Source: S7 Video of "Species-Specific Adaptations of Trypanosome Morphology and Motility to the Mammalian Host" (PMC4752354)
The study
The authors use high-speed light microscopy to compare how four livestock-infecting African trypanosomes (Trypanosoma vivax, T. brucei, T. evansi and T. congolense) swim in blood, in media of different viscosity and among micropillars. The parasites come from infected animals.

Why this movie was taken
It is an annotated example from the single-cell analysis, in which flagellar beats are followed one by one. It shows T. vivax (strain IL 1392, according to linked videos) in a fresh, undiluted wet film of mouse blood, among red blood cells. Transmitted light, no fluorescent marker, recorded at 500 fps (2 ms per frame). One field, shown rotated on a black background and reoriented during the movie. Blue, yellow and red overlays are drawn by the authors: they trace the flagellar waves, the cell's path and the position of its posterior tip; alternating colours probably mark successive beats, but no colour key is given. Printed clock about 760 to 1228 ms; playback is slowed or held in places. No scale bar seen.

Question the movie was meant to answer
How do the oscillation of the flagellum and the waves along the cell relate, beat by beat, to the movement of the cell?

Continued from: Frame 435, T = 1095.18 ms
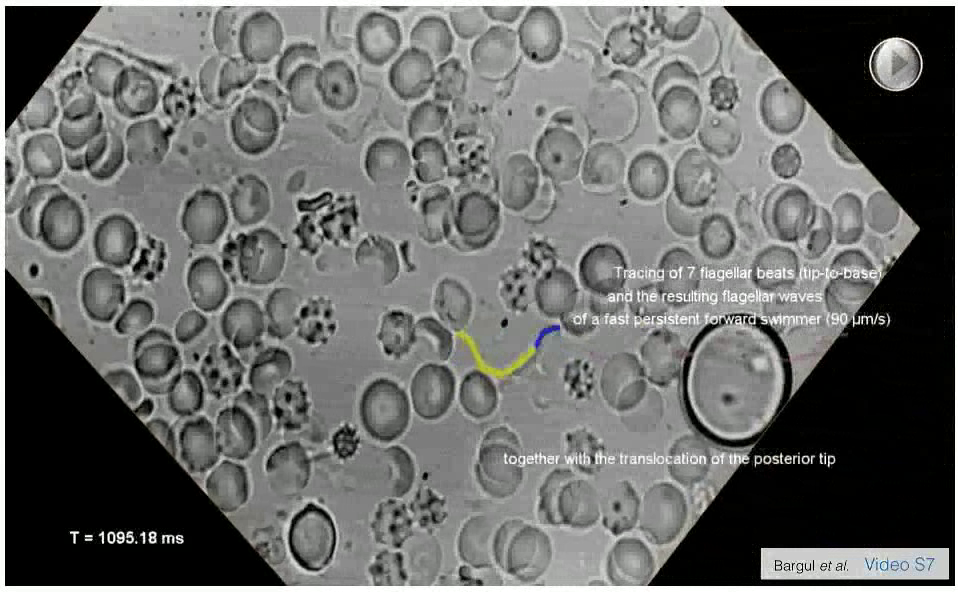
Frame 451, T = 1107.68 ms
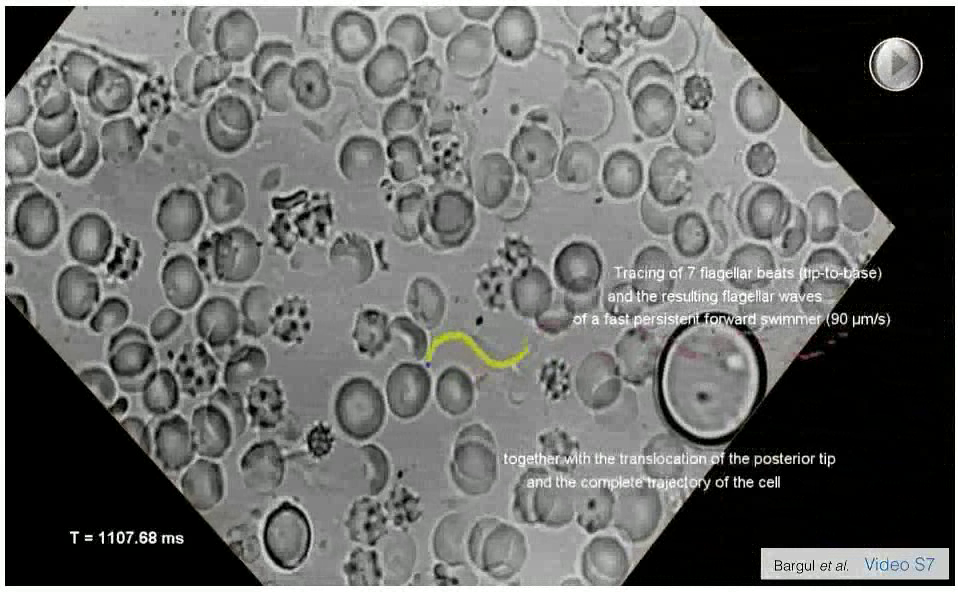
The parasite completes one flagellar wave and starts the next. The old crest leaves at the posterior by about 1105 ms, the trough moves about 4 µm toward the posterior, and a new opposite bend forms behind the anterior tip. The anterior stretch first flattens, then hooks sharply in the last few milliseconds, swinging the tip about 3 µm sideways to the edge of the oval red cell, which does not visibly move. Such alternation is expected as dynein activity switches sides of the axoneme.

One traced beat now includes both crest and trough, and the next begins as a dot at the tip. Starts about 36 ms apart give about 28 beats a second. At 90 µm/s each beat would gain a little over 3 µm, and from the previous beat start to this one the posterior advances about 3 to 4 µm. Within this interval alone it gains less than 1 µm, so steps must be compared at equal phases.

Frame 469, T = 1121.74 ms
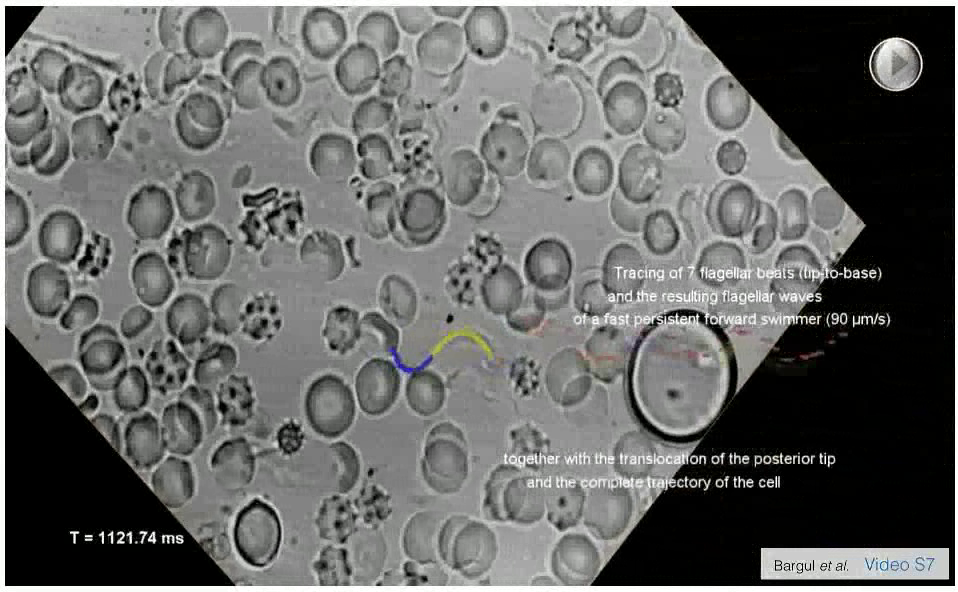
The parasite converts the hook at its leading tip into a full bend and passes the previous bend down its body, as expected when dynein activity switches sides of the axoneme and the new bend travels tip-to-base. From a dot at the tip, the new trough reaches about 8 µm in the first 9 ms. It then deepens and shortens in outline, as the tip draws back about 2 µm and curls up beside the folded red cell.

The older trough runs out at the posterior. The crest now occupies the rear half, having moved about 6 µm past the red cells, roughly 400 µm/s. This is the arch seen without tracing at 887 ms in the first showing.

The body gains far less: both ends finish about 1.5 µm farther forward, close to the 1.3 µm expected at 90 µm/s. Because the tip first reaches ahead and then pulls back, its position mixes bending with true progress. Crest and trough lie nearly 9 µm apart, which gives a wavelength of about 16 to 18 µm.

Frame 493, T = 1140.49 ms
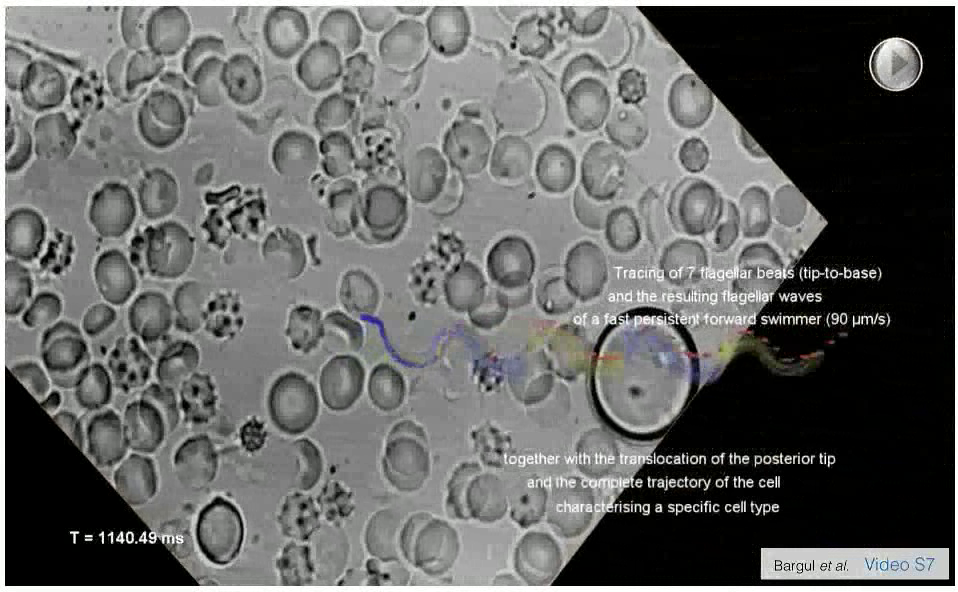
The parasite passes the trough from its anterior end into mid-body and starts another opposite bend at the tip, so the tip-to-base rhythm continues. Over 19 ms the trough moves about 5 to 6 µm toward the posterior relative to the red cells, roughly 300 µm/s. The stretch ahead of it first straightens, and by 1140 ms its tip is curling over. This fits dynein activity switching sides of the axoneme again. The tip swings 3 to 4 µm sideways toward the oval red cell beyond the folded one and ends about 2 µm farther back, although 90 µm/s predicts about 1.7 µm of gain, so bending still masks progress at this end.

The older crest's trace fades out, so the posterior end cannot be followed. Behind it emerges a chain of alternating waves with a stepped posterior-tip track, the record of the beats traced so far. The chain stays put while the red cells slide past at about 350 µm/s, close to the wave speed, so it keeps each wave in register and is not a map of the cell's path through the blood.

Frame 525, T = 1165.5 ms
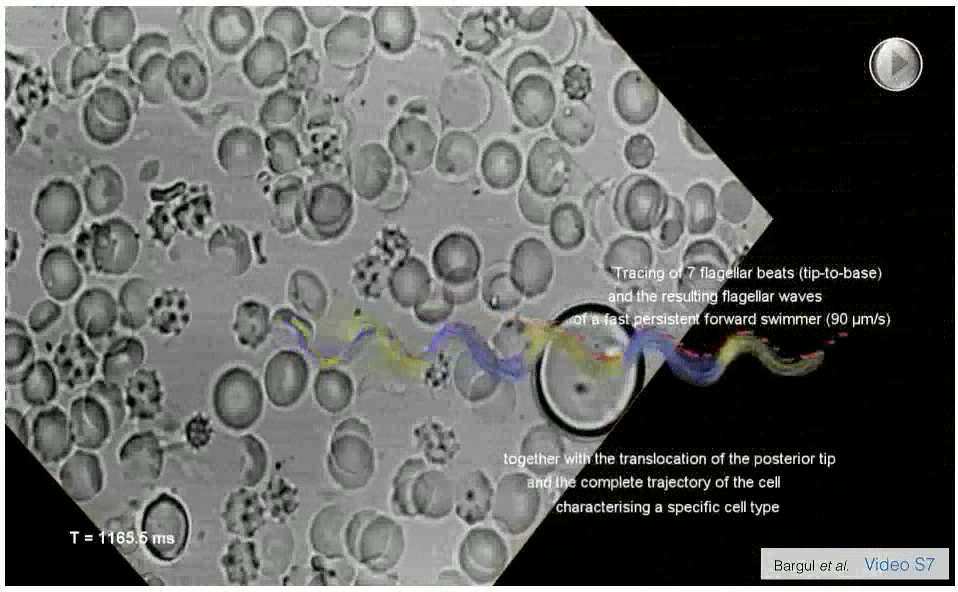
The parasite completes another tip-to-base cycle while its front reaches the folded red cell. At about 1144 ms the stretch behind its leading tip has curled into a crest and a new opposite bend starts ahead of it, deepening into a full trough by about 1162 ms. This beat starts about 36 ms after the one that began near 1108 ms, again close to 28 beats a second.

At the start of this beat the tip is about 4 µm beyond its place at the start of the last one, roughly the 3 µm expected at 90 µm/s. It then lies across the folded red cell and gains little more. As it does so, the folded cell's curved profile flattens and tilts, while distant red cells keep their shape. The tip is probably pushing it, so the swimmer meets an obstacle here.

Older crests and troughs in the chain lie about 16 µm apart. That spacing is the wavelength, whereas each beat carries the cell only about 3 µm.

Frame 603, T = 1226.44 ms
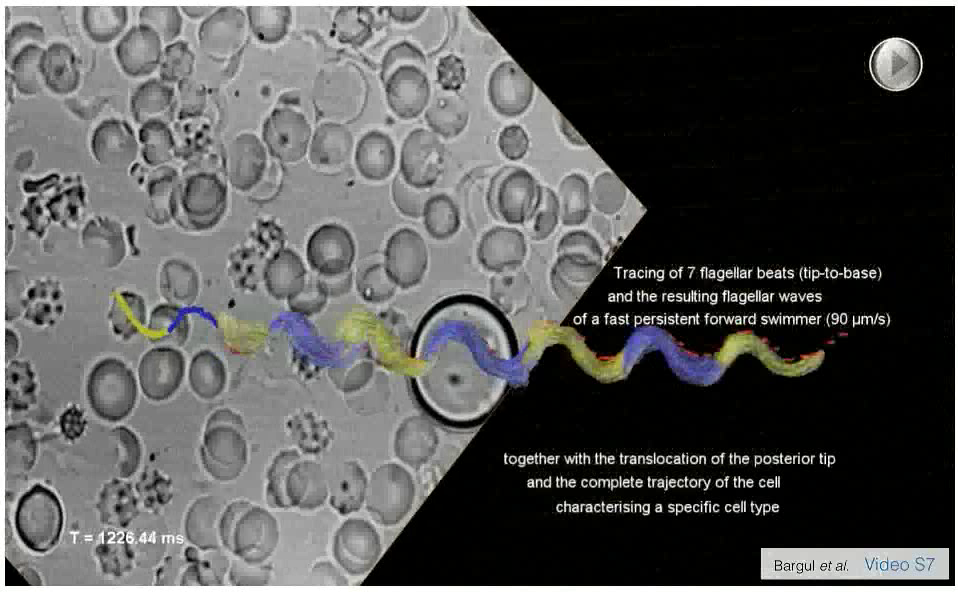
The parasite keeps its tip-to-base rhythm as its front works past the folded red cell and on to the echinocyte beyond. New bends start at the tip at about 1173 and 1211 ms. Between about 1145 and 1190 ms the traced tip bends along the rim of the folded cell and gains only about 1 µm. It then reaches over the echinocyte, about 5 µm farther on. Averaged over the two beats from 1144 to 1211 ms this is still about 80 µm/s, near the labelled 90. The gain per beat is thus apparently uneven where the cell meets resistance, though the trace is hard to separate from the red-cell rim.

The folded red cell turns from a crescent to a rounder face and the echinocyte changes outline, so the swimmer probably pushes both aside. The rounded red cells along the lane do not change in this way.

The chain shows six crests about 16 µm apart. At 28 beats a second each beat gains about 3 µm, or 0.2 wavelength. Successive shapes stack into a narrow ribbon, so each bend keeps its form as the body moves through it.

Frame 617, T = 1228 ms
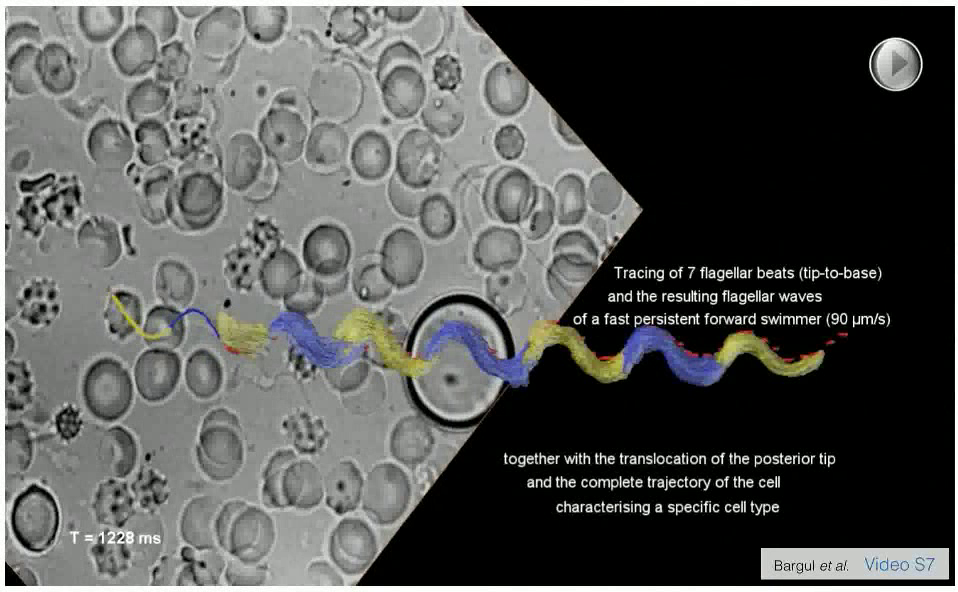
The parasite holds the same wave phase, because only 1.6 ms pass before the clock stops: about one camera frame and a few percent of a beat. Over that time a wave should slip back about 0.6 µm and the cell advance about 0.15 µm, too little to resolve here. The final trace shows one posture, a trough at the anterior end across the echinocyte and the red cell that was folded, and an opposite crest behind it. The next bend has thus entered before the last one leaves. That overlap probably keeps thrust nearly continuous, which matters for a cell too small to coast.

The chain and its posterior-tip steps cannot be read as distances through the blood, since the view moved at about wave speed. Measured against the red cells, the tip has gone about 19 µm in six beats, a little over 3 µm each. The red cell it crossed remains turned to a rounder face and is not visibly stretched, so it looks displaced rather than deformed. The neighbours may give the swimmer something to push on, but no force is measured.

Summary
*T. vivax* swims by passing bends along one flagellum attached to its body. In trypanosomes generally, dyneins sliding the axonemal doublets make these bends, and the elastic cell follows. The movie shows one stretch of footage twice: untraced from 760 to 993 ms, then traced from about 995 to 1228 ms while the clock runs on. The swimmer is therefore one cell throughout. It is faintly visible from 760 ms as a single long wave with a thin front and thick rear, and crosses a plasma lane toward a folded red cell. A second parasite with several short bends beats in the same lane without leaving its place.

A new opposite bend repeatedly forms at the leading anterior tip (about 998, 1036, 1071, 1108, 1144, 1173 and 1211 ms), deepens, moves toward the posterior and runs out there. Crest and trough overlap on the body, which probably keeps thrust nearly continuous in a fluid where the cell cannot coast. Red cells on the route respond: one tips as the swimmer passes under it (766–776 ms), and the folded one turns to a rounder face (about 920–992 ms, repeated at 1155–1226 ms). Distances use the scale bar of a companion movie of the same field.

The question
Answered for this cell. Each full side-to-side oscillation of the anterior tip launches one wave, a crest plus a trough, that travels to the posterior. Beats start about 36 ms apart, near 28 a second, and the wavelength is about 16 µm, close to the whole cell's length. Waves move backward past the red cells at about 350–400 µm/s. The tip advances about 19 µm in six beats (998–1211 ms), or 90 µm/s, matching the label. Each beat thus gains a little over 3 µm, about 0.2 wavelength. Within a beat, tip swings of 3–6 µm mask this gain, so steps must be compared at equal phases.

The completed chain shows regular waves but is not a map through blood, because the view moves at about wave speed. One traced cell without reversals cannot show how other wave patterns change movement.

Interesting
1. The swimmer's speed seems to come from long, fast waves rather than unusually low slip. *T. brucei* measured in a fluid of 5 mPa·s has 8.6 µm waves, about 20 beats a second and 28 µm/s (PMC12136433), which works out at roughly 0.16 wavelength per beat, against 0.2 here. Confidence is moderate, since fluid and confinement differ. Test: film both species in the same plasma, at matched viscosity and distance from glass.

2. Two parasites beat in the same lane, yet the one with a single long wave crosses it while the one with several short bends stays. Waveform, attachment to a red cell or cell stage might explain this. Confidence is low, with one cell of each. Test: label flagellum and kinetoplast, then compare wavelength, wave direction and progress in many cells.

3. Red cells turn as the swimmer's body reaches them, and its tip seems to gain little while under the folded cell (about 1145–1190 ms) and then about 5 µm. Contact may first hold the cell and then let it push off. *T. brucei* is known to displace red cells without deforming them (PMC3499580). Confidence is high that the red cells move and low for the effect on speed, since the trace runs along the red-cell rim. Test: follow the posterior tip beat by beat in cells meeting pillars or red cells and in cells in open plasma.

